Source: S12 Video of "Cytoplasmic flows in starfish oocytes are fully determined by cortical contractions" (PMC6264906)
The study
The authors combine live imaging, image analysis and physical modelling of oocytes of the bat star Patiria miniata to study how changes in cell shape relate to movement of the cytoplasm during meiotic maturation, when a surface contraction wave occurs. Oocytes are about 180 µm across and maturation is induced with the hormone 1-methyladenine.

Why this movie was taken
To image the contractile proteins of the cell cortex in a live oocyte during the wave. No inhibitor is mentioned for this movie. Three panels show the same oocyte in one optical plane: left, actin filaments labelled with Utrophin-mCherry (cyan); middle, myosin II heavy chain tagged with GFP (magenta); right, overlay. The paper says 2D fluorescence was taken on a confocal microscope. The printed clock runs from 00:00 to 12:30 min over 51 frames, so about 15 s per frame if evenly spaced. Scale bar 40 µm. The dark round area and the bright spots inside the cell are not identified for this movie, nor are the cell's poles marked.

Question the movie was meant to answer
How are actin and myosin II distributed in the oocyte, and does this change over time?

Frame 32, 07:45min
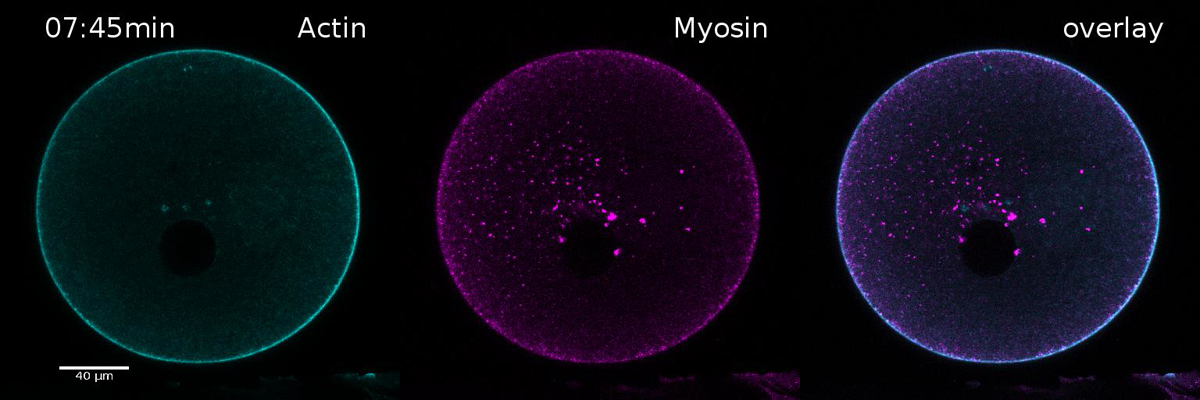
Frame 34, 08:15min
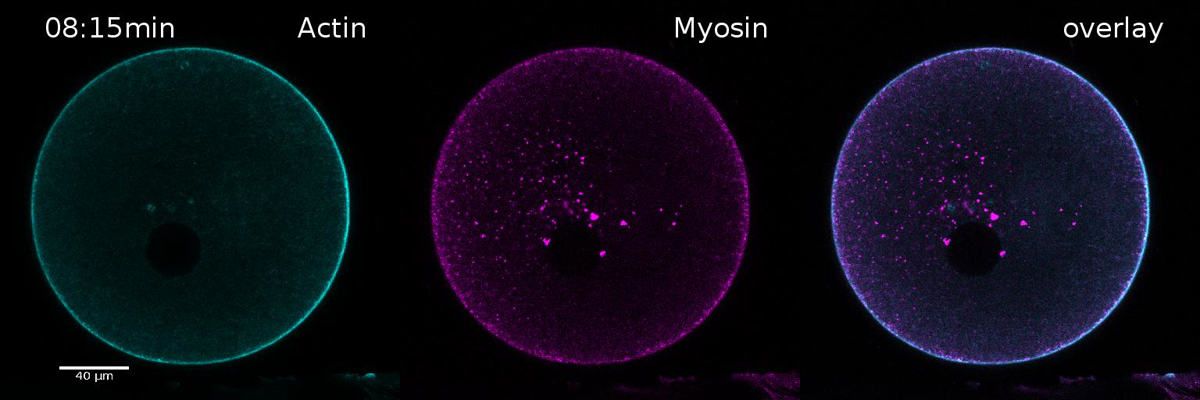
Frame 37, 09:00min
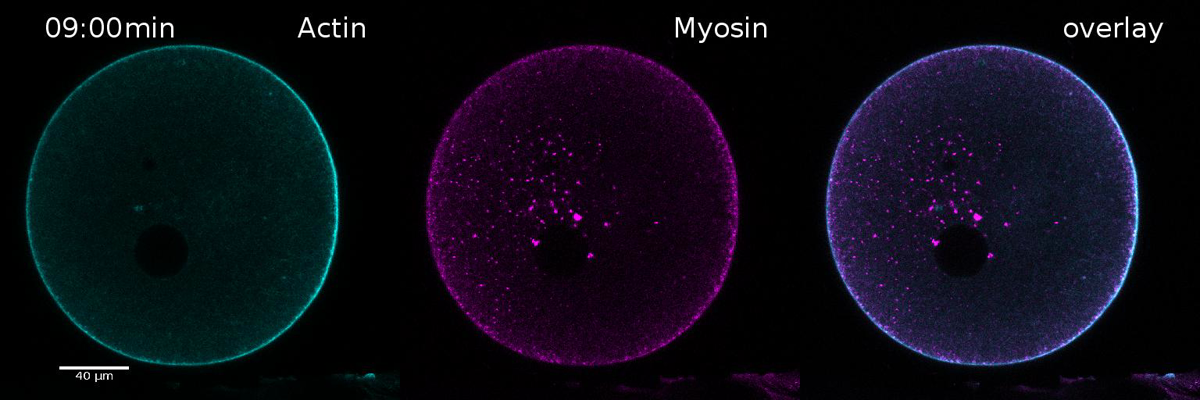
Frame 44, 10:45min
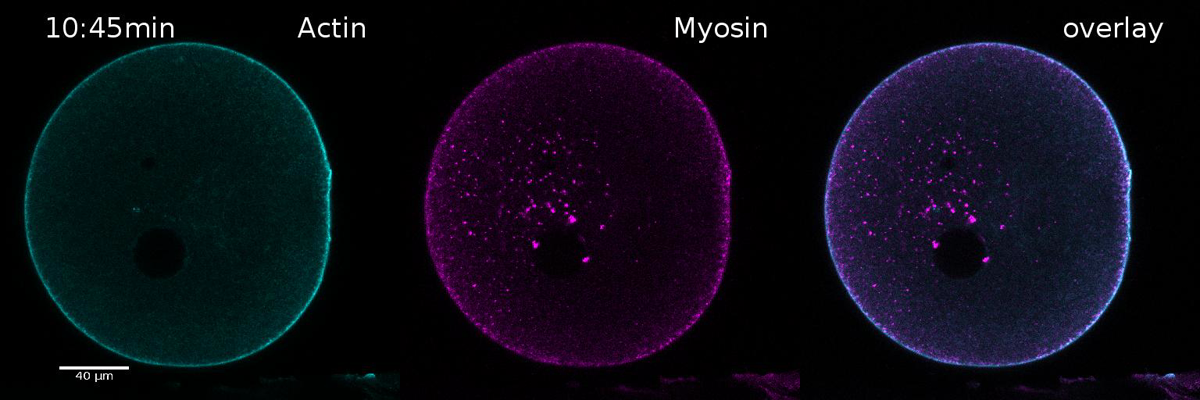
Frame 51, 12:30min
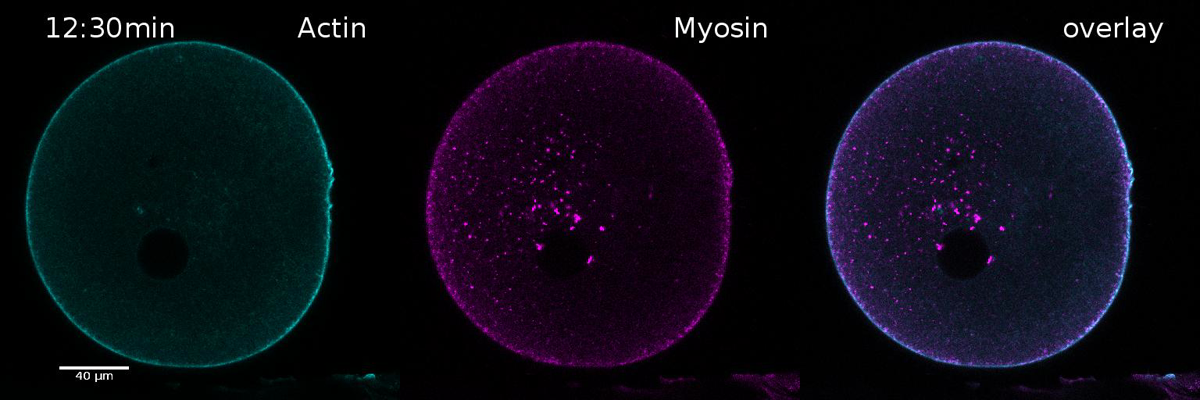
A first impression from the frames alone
The cap wrinkles as its contractile proteins decline, not when they peak. Seen: Utrophin at the pole peaks near 09:15. Angular corners appear at about 09:30-10:00, one becomes a kink by 10:45, and several folds or small loops form by 11:45-12:30 while signal falls. Inference: surface compressed during contraction may only become visible as folds when tension drops, as excess membrane over a relaxing cortex. Buckling of a stiffened cap, envelope attachment, or actin-driven protrusion near the polar-body site are alternatives.

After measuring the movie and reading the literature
Starfish egg cap crinkles after it stops shrinking
In one starfish oocyte (1 of 1 in this movie, not seen in 2 other oocytes checked), the flattened cap reached by the contraction wave bends at two corners when its actin and myosin are at their highest, then crumples into micrometre-sized folds over about three minutes, mostly after its surface has stopped shrinking and while the actin and myosin fade.

This rests on one oocyte, and the wrinkling did not repeat in the two other untreated oocytes where it could be looked for. The cause could not be tested: no movie carries a membrane label or a tension measurement, and this one ends before polar body emission.

When the surface contraction wave reaches the side of this oocyte that carries the bright haze, the cortex there flattens and brightens in both actin and myosin. The first reader saw this cap wrinkle afterwards. The wrinkles are real. Close views show two corners at the edges of a flat facet about 38 µm wide, then a looped fold at the upper corner and small bumps in the middle. Fine roughness of the cap outline rises from about 0.1 pixel before frame 37 to 0.59 pixel at frame 51, with bumps of about 1 µm, while neighbouring and opposite cortex stays nearly smooth.

The timing claim needs correcting. Actin over the whole cap peaks at frame 39, and both corners pass the detection limit at that same frame. At the largest fold the local actin and myosin peak later, at frame 43, when bending is already under way. So folding starts at the peak. During the decline comes most of the growth, and the start of the mid-cap folds, one of three fold regions. The lower-corner fold shrinks again by frame 51. Bleaching does not explain the decline, since the opposite cortex holds steady.

Tracking myosin texture along the outline adds a useful fact. Landmarks on either side of the cap approach from 205 to about 162 pixels by frame 40, a loss of about a fifth, and then almost stop. Folds keep growing for two to three minutes. This argues against continuing compression as the driver and fits slack surface appearing over a thinning contracted layer, but only 2-3% of outline length goes into folds. Falling tension and excess membrane are inferred.

The strongest rival is polar body formation. In S11 the polar body also starts as a sharp corner, and Satoh 2013 reports tension and actin falling at the top of the animal pole as the bulge forms. The upper fold here is about polar-body sized and keeps extra actin and myosin. The separate middle and lower bumps are harder to explain this way.

In S11 the same measurement detects the polar body but no folds beside it; S6 and blebbistatin-treated S9 show a single bump. The source text read does not mention folds, its shape analysis removes such detail, and Fig 8F shows one polar body only; Figs 1-7 were not opened. I found no paper describing several folds. This is a modest, testable lead.

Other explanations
1. Early polar body protrusion at the upper corner, about 30% as the main cause and likelier than not as a contributor to that fold. For: the fold complex is about 17 µm wide (px -45 to -15), at the haze side, and keeps extra actin and myosin, local peak f43. S11's polar body also begins as one sharp corner, and Satoh 2013 places actin and tension remodelling there. Against: it projects only about 1 µm after three minutes, and the folds in the middle and at the lower corner need another cause. Untested: the movie ends before any polar body is seen.
2. Buckling of a stiff contracting sheet at peak contraction, about 17%. For: corners at f37-39, at peak. Against: landmark spacing is nearly fixed during most fold growth. It can explain the start, not the growth.
3. Attachment to, or crowding against, the vitelline envelope or debris, about 5%; not testable, no envelope signal.
4. Artefact (compression, focus, thinner line being easier to resolve), under 3%. The line is thinner in early frames (4.8 px against 5.9 at f51) yet smooth; flanks and far side stay smooth.

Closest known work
Nearest opened: PMC3832532 (Satoh 2013, passages read): in another starfish, tension at the top of the animal pole falls with actin before and during the polar body bulge and rises at its base. Same: falling actin at the pole late in the wave with surface bending. It equally supports the polar body rival. Left as new: several separate micrometre folds across the cap, and their growth after the surface has stopped shrinking; the passages returned do not describe these.
PMC5636809 (Bischof 2017, passages read): same species and wave, myosin recruited to the contracting cortex, contractility switched off at the rear, flattening reaching the animal pole with polar body formation, protrusion independent of the wave. No word match for wrinkle, fold, ruffle, buckle or excess; its figures were not opened.
PMC7705106 (passages read): Rac and Arp2/3 promote the polar body bulge while Rho drives the wave. No folds described in those passages.
PMC9206115 (passages read): Rho and RGA-3/4 at the animal pole in starfish; no match for folds.
PMC6018151 (abstract only): isolated contractile actomyosin sheets buckle; a cell-free physical analogue.

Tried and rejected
A polar outline from the cell centroid jumped at f34 because the cell mask probably merged with the printed label; replaced by a direct right-edge trace and a text-masked contour. Landmark tracks inside about ±80 px jump at f42-44 at the fold, so only tracks at ±100 px and beyond are used for compaction. Bleaching, saturation and line thickness were checked and rejected as causes. S11 was tested with a matched filter in micrometres: it detects the polar body (0.1-0.2 to 1.08 µm) but flanks stay at 0.09-0.18 µm; folds like the main movie's mid-cap ones (0.75 px, about 0.43 µm) should have been seen, though S11 pixels are coarser (0.97 µm).

